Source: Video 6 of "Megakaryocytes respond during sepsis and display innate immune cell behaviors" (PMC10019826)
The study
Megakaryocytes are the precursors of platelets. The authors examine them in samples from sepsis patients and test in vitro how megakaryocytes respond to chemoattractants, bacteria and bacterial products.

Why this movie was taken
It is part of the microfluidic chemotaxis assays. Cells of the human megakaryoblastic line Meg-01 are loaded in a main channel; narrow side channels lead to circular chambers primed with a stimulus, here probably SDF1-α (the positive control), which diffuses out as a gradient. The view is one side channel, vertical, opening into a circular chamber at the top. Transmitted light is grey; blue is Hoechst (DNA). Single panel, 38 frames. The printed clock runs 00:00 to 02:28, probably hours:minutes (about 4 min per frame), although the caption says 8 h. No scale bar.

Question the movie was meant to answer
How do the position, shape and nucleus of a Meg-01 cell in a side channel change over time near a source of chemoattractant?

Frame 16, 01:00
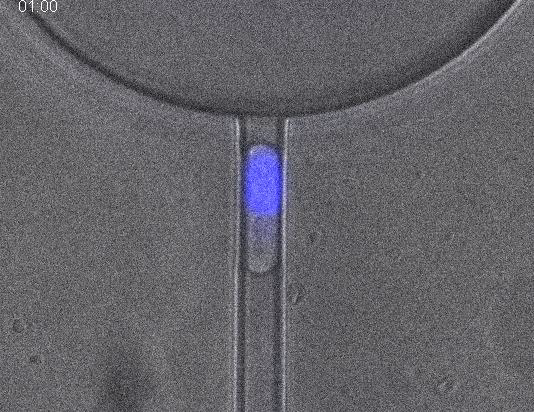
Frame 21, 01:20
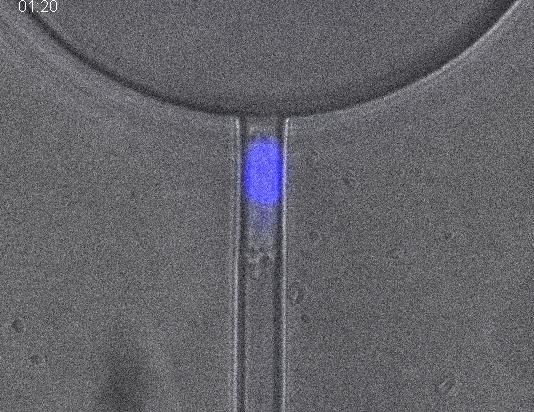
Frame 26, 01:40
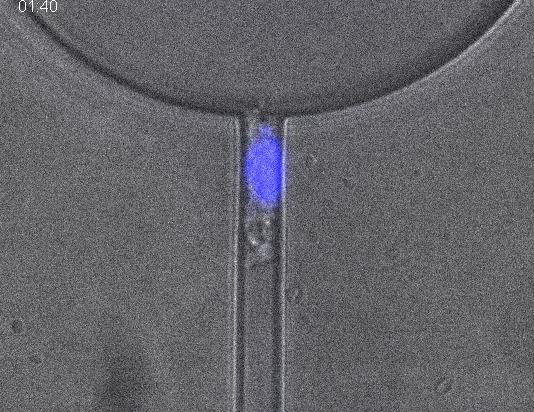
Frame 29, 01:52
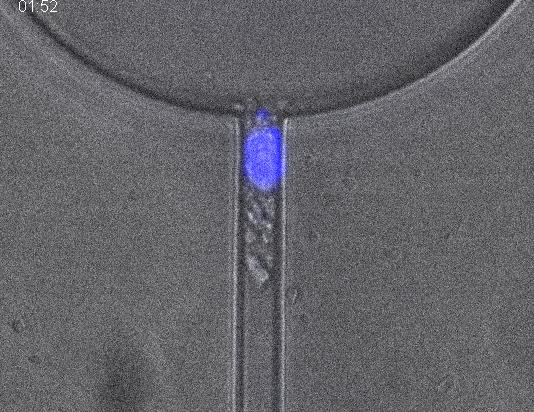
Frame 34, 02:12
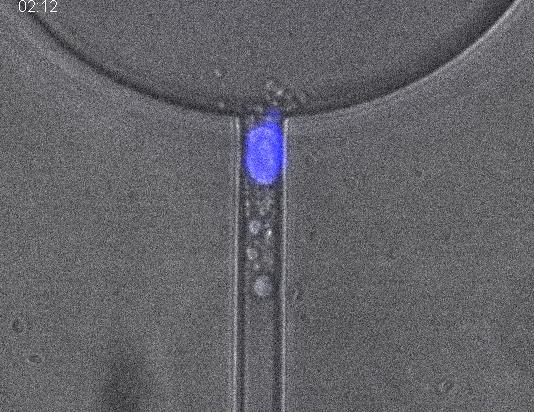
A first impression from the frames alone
The nucleus moves fastest while the cell is coming apart, as rear material extends the other way. Seen: the nucleus advances farther between 01:16 and 02:12 than during the whole smooth creep, with its quickest steps around 01:40–01:52. The rear material then lengthens away from the chamber, so the cell-derived material spreads over more channel than the intact cell occupied. Inference: loss of a rear tether, contractile pressure or pressure released on breakup could drive the nucleus forward like a piston, so faster nuclear movement need not mean better chemotaxis. A nucleus-only tracking score could count a fragmenting cell as a fast migrator. Simple one-way flow does not readily explain opposed movements.

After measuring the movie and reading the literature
Nucleus jumps forward as a trapped cell fragments
In one human megakaryocyte-like cell breaking up inside a narrow channel, the nucleus moved toward the chamber in three short jumps while debris ended up spread both ways, but the jumps were no faster than intact cells crossing similar channels and their cause was not tested.

First, the limits. This is one cell. No opened movie (0 of 5) shows another breakup inside a side channel, and the tests that would reveal cause (inhibitors, reporters, beads, aligned cells) cannot be run here. Cause is untested.

A Meg-01 cell fills a channel about 11 µm wide, nucleus leading, and creeps toward a chamber. At 01:16-01:20 its outline breaks into blebs, and within an hour it is a compact nucleus with vesicles on both sides.

The net claim holds: the nucleus moves 5.8 µm over 19 creep steps and 8.3 µm over the next 14, at three thresholds, with drift near 1 px. It is not a general speed-up. Three steps, 20→21, 26→27 and 27→28, carry 15.8 of 26.7 px; the other 11 average exactly the creep rate. Medians barely differ, the nucleus slips back once and then stops, and blebbing goes on for frames 22-25 with little net movement.

Opposed motion is real but partial. Rear and nucleus move apart in 7 of 14 steps, including 2 of the 3 jumps. In the largest jump they move the same way, and from frame 21 to 27 the rear limit comes closer to the chamber overall (274 to 253) before extending to 300. Contraction followed by two-way spreading fits best; a brief pressure pulse when the seal broke is not excluded. 

The warning about false fast migrators is not supported. The peak, 0.41 µm/min, is below all 5 sampled intact crossings in files 1, 3 and 5 (0.45-2.7 µm/min), if the clocks are as printed. The paper scored categories, not nuclear speed, and this nucleus did not clear the mouth.

An intact channel-filling cell in file 2 also moves its nucleus forward, with cytoplasm building up behind, so breakup is not required; it made no comparably outlying step (0 of 45), although its track is noisy.

The source reports release of vesicles in channels but no nuclear jumps; Figure 3 shows none. The likely caption says the cell does not migrate further after rearrangement, which is inexact for this nucleus if the file is correctly matched. Nuclear movement with pauses in dying fly cells, driven by myosin, is already shown, as is pushing of confined nuclei by a contractile rear. What is left is a modest single-cell example in a new setting.

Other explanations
1. Brief flow or pressure release when the cell's seal on the channel breaks (about 25%). For: round-ended plug creeping at constant rate; jump in the interval when the outline breaks; in 26→27 nucleus and rear both move to the chamber; no tracer in the channel. Against: 2 of 3 jumps have the rear moving the other way, and fragments later leave both ends, so steady one-way flow fails.
2. Continued migration with nuclear advance independent of death (about 15%). For: in intact file 2 cell the nucleus advances 80 px in frames 22-67 while cytoplasm builds up behind it, so breakup is not needed; background rate after breakup equals the creep. Against: 0 of 45 large steps there.
3. Measurement effect alone: nuclear rounding, loss of the front blue lobe, drift (about 6%). For: shortening contributes. Against: both edges advance, at three thresholds.
4. Rear tether snapping (about 4%). No tether or recoil is seen.

Warning that nucleus-only tracking would count a dying cell as a fast migrator: not supported. Peak 0.41 µm/min (average 0.15 over frames 20-34) against 0.45-2.7 µm/min in 5 of 5 sampled intact crossings in files 1, 3, 5. Caveats: those tracks are cell bodies, 10-min frames, clocks taken as printed.

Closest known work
Nearest, PMC6658619 (opened): in dying fly leg cells the nucleus relocates, then moves back with a pause as a myosin cable contracts (12 tracked control nuclei); cutting the cable moves it back in 9 of 16. Same: nuclear shift with interruptions in a dying cell. Different: epithelium, tested cause, no channel or gradient.
PMC8508646 (opened): review of the same, and of ROCK/myosin-driven blebbing and nuclear breakup in cultured cells.
PMC11338266 (opened): living cancer cells in 3D channels; rear contractility pushes the nucleus, which accelerates in the channel. Different: no death.
PMC3206950 (opened): blebbing coupled to nuclear budding; resembles the front blue lobe, not the shift.
PMC5051935 (abstract only): blebbing of confined Dictyostelium.
Source PMC10019826 (opened): budding in channels, no nuclear jumps.
Left as new: only the description, in one cell, of such jumps during breakup of a channel-filling Meg-01 cell.

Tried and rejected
- Drift, repeated frames, threshold, front-lobe bias as full explanation: rejected.
- Sustained acceleration through frames 20-34: rejected; 3 of 14 steps carry the excess, medians 0.9 and 1.1 px.
- Rear opposed throughout: rejected, 7 of 14 steps. My own first draft said opposed motion was essentially only at 27→28; a check corrected this to 2 of 3 jumps.
- 'Share of motion in the top three steps' as a signature: weak. 0.59 here, 0.43 at most in the creep, but up to 0.52 in the intact file 2 cell. Jump size, not share, is what differs.
- Hoechst sum: not used, saturated.
- Flow test: impossible, no free particles in the channel.
- Chamber breakups in files 5, 6: 10-min frames and moving cells prevent an aligned nuclear test.
- A check returned nothing; rerun as a check.

